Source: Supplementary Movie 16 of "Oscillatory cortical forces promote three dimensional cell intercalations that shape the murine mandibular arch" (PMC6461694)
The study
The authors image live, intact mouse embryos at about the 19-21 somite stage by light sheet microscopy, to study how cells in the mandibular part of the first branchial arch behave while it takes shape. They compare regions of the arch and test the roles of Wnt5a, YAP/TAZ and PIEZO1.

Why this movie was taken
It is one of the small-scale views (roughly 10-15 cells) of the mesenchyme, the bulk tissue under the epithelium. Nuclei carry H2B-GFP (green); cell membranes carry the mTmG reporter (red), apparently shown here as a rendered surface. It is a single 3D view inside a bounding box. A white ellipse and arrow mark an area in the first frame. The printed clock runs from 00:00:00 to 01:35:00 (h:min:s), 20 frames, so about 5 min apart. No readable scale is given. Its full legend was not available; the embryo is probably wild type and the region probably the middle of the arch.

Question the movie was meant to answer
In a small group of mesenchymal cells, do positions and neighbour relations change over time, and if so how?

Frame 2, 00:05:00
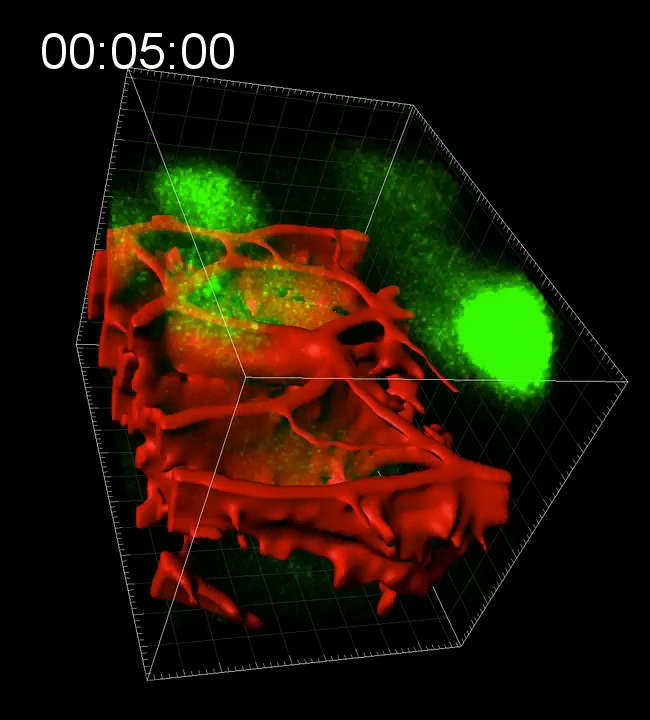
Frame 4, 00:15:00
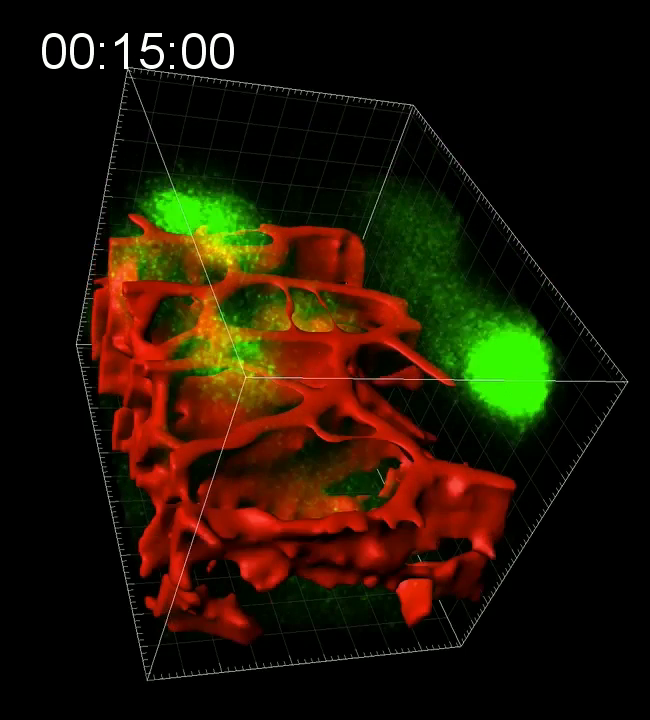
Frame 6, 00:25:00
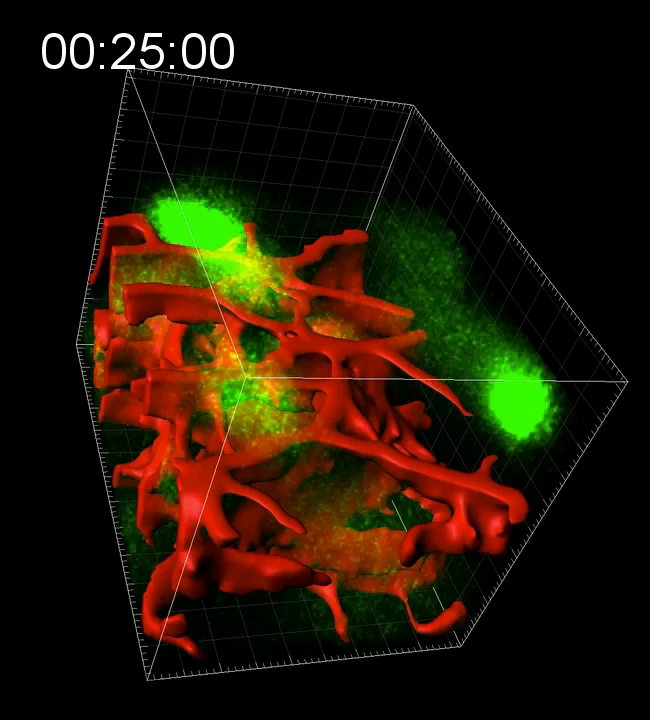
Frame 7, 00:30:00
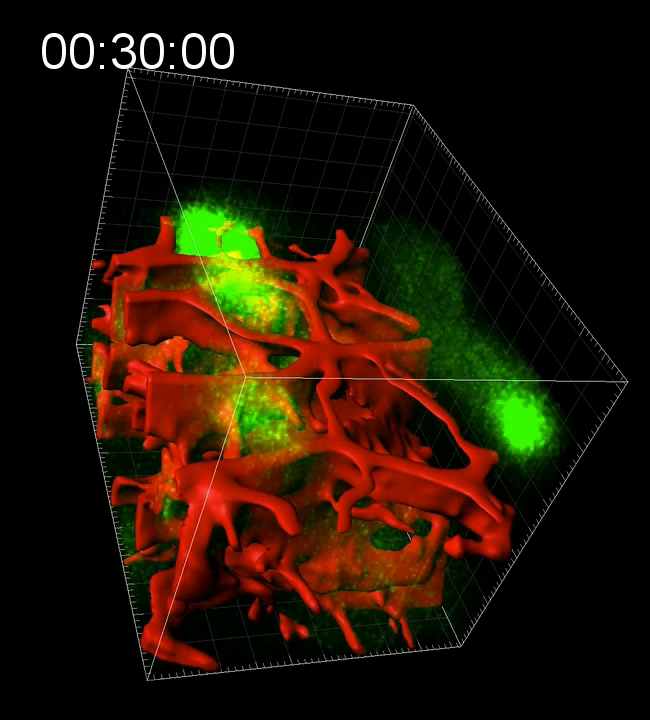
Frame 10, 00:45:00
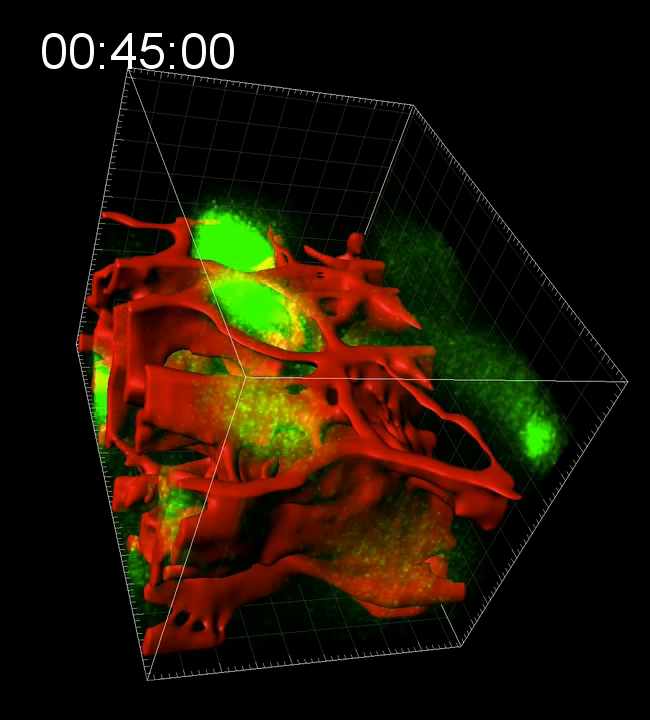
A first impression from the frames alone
A nucleus comes to lie in a newly opened compartment, but the inserting cell may not be the arrowed one. Frames: a second H2B-GFP lobe appears inward of the arrowed nucleus by 10-15 min. It crosses the outermost mTmG wall and fills a lens-shaped compartment by 45 min, then stays there to the end. The notes identify this inner nucleus as the arrowed one. However, the outer nucleus also follows a short, smooth path from the arrowed position through 5, 10, 15, 20 and 25 min. An equally economical reading is that the arrowed cell stays outside and a cell rising from depth wedges between it and its dim neighbour. Inference: that would be intercalation along the viewing depth, with a different cell moving and a different pair of neighbours separated. In either reading local neighbour relations change without a clear mitosis.

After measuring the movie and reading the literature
Inserting nucleus is most likely the arrowed one
In this mouse jaw tissue, the nucleus that ends up in the lens-shaped space is most likely the cell the authors marked, and the second nucleus that raised the doubt is a different one that comes into view behind it.

First, what cannot be tested: this is one event in one rendered view, without depth or raw sections. Membrane contacts cannot be scored, and none of five other movies shows the group.

The question was which cell inserts: the one the authors marked, or a neighbour rising from depth. Two nuclei do replace one blob, clearly from 15 min, and the inner one lies in a lens-shaped outline from about 45 min to the end.

The first reader thought the outer nucleus continued the marked cell's path. Tracking says otherwise. Moving the blob forward with the step of each of four neighbouring nuclei brings it nearer the inner lobe in four of four cases: 7-20 px away, against 36-49 px for the outer. Predicting neighbours from each other errs by up to 25 px. To be the outer nucleus, the marked one would have to step about 27 px left, which happens in none of 20 neighbour steps. Tracing back, the inner lobe lands 4-12 px from the blob, the outer 55 px. One reference, a nucleus clipped by the box, separates the readings only weakly. The outer lobe's back-traced position is nearly dark in frames 1-2, so it is a newcomer to the view. How it arrives is untested.

The source figure agrees: its arrow is on the inner nucleus in three of three stills. The legend says this cell intercalates and separates neighbours below it. The supplement counts full intercalation in 30 of 48 middle groups and 2 of 44 distal groups.

The wall it seems to cross needs caution. No large rendered membrane lies above a constant height in the frames checked, while tissue moves down 91-147 px, and none is drawn around the marked nucleus at time 0. New membrane therefore partly appears by rendering. But coverage at that height changes from 8% to 73% of columns, so a fixed limit is not the whole account.

Neighbour change is partly seen. The two lower nuclei go from about 74 to 148 px apart, mostly late, and the marked nucleus comes level with one. Against a simple insertion between them, it never approaches the other: that distance rises from 95 to about 113 px. One nucleus is lost in frames 7-10. This is compatible with the authors' claim, not proof of it.

The printed clock steps 5 min but the legend and Methods say 10. The alternative identity is unlikely (about 7%); what remains is already published.

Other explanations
1. The arrowed cell stays outside and another cell wedges in from depth: about 7%. For: saturated, overlapping green; brightest peak can be read as one chain, and one of four references separates the readings weakly. Against: needs a step of about 27 px left, seen in 0 of 20 neighbour steps, and misses of 33-49 px; contradicts the authors' arrows.
2. Division of the arrowed nucleus: about 2%. No condensation or rounding seen; both resulting nuclei are full-sized and bright.
3. As to contacts, no real neighbour change, only cropping, rendering and depth shifts: about 30%. For: the arrowed nucleus never nears the caudal-left one, the right nucleus is lost in frames 7-10, and depth is unknown. Against: late widening of the lower pair from about 74 to 148 px.

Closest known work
PMC6461694 (source; passages, figures and supplements opened) is nearest: same cell, same event. Left as new: only the note that a second nucleus appears behind it and that rendered membrane coverage changes, which are cautions about the movie. PMC10247533 (passages opened): radial intercalation of multicellular mouse axial mesoderm rosettes into endoderm; differs in tissue and unit. PMC5364273 (passages opened): radial intercalation of zebrafish deep cells; differs in animal and tissue. PMC8570695 (abstract only): neighbour exchange in mouse lung epithelium.

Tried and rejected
Two-Gaussian fits also split the single blob in frames 1-3, so a better two-lobe fit there was not taken as two nuclei; it also means an early hidden overlap cannot be excluded. A fully fixed rendering limit was too strong a statement and was narrowed after the column test. My earlier 3-13 px control error used one nucleus; with four neighbours it is up to 24.6 px. Red block matching was noisy (midL frame 4 to 5 gave -20 px, correlation 0.47). The first script failed on an import. The lens-shaped space was not measured.

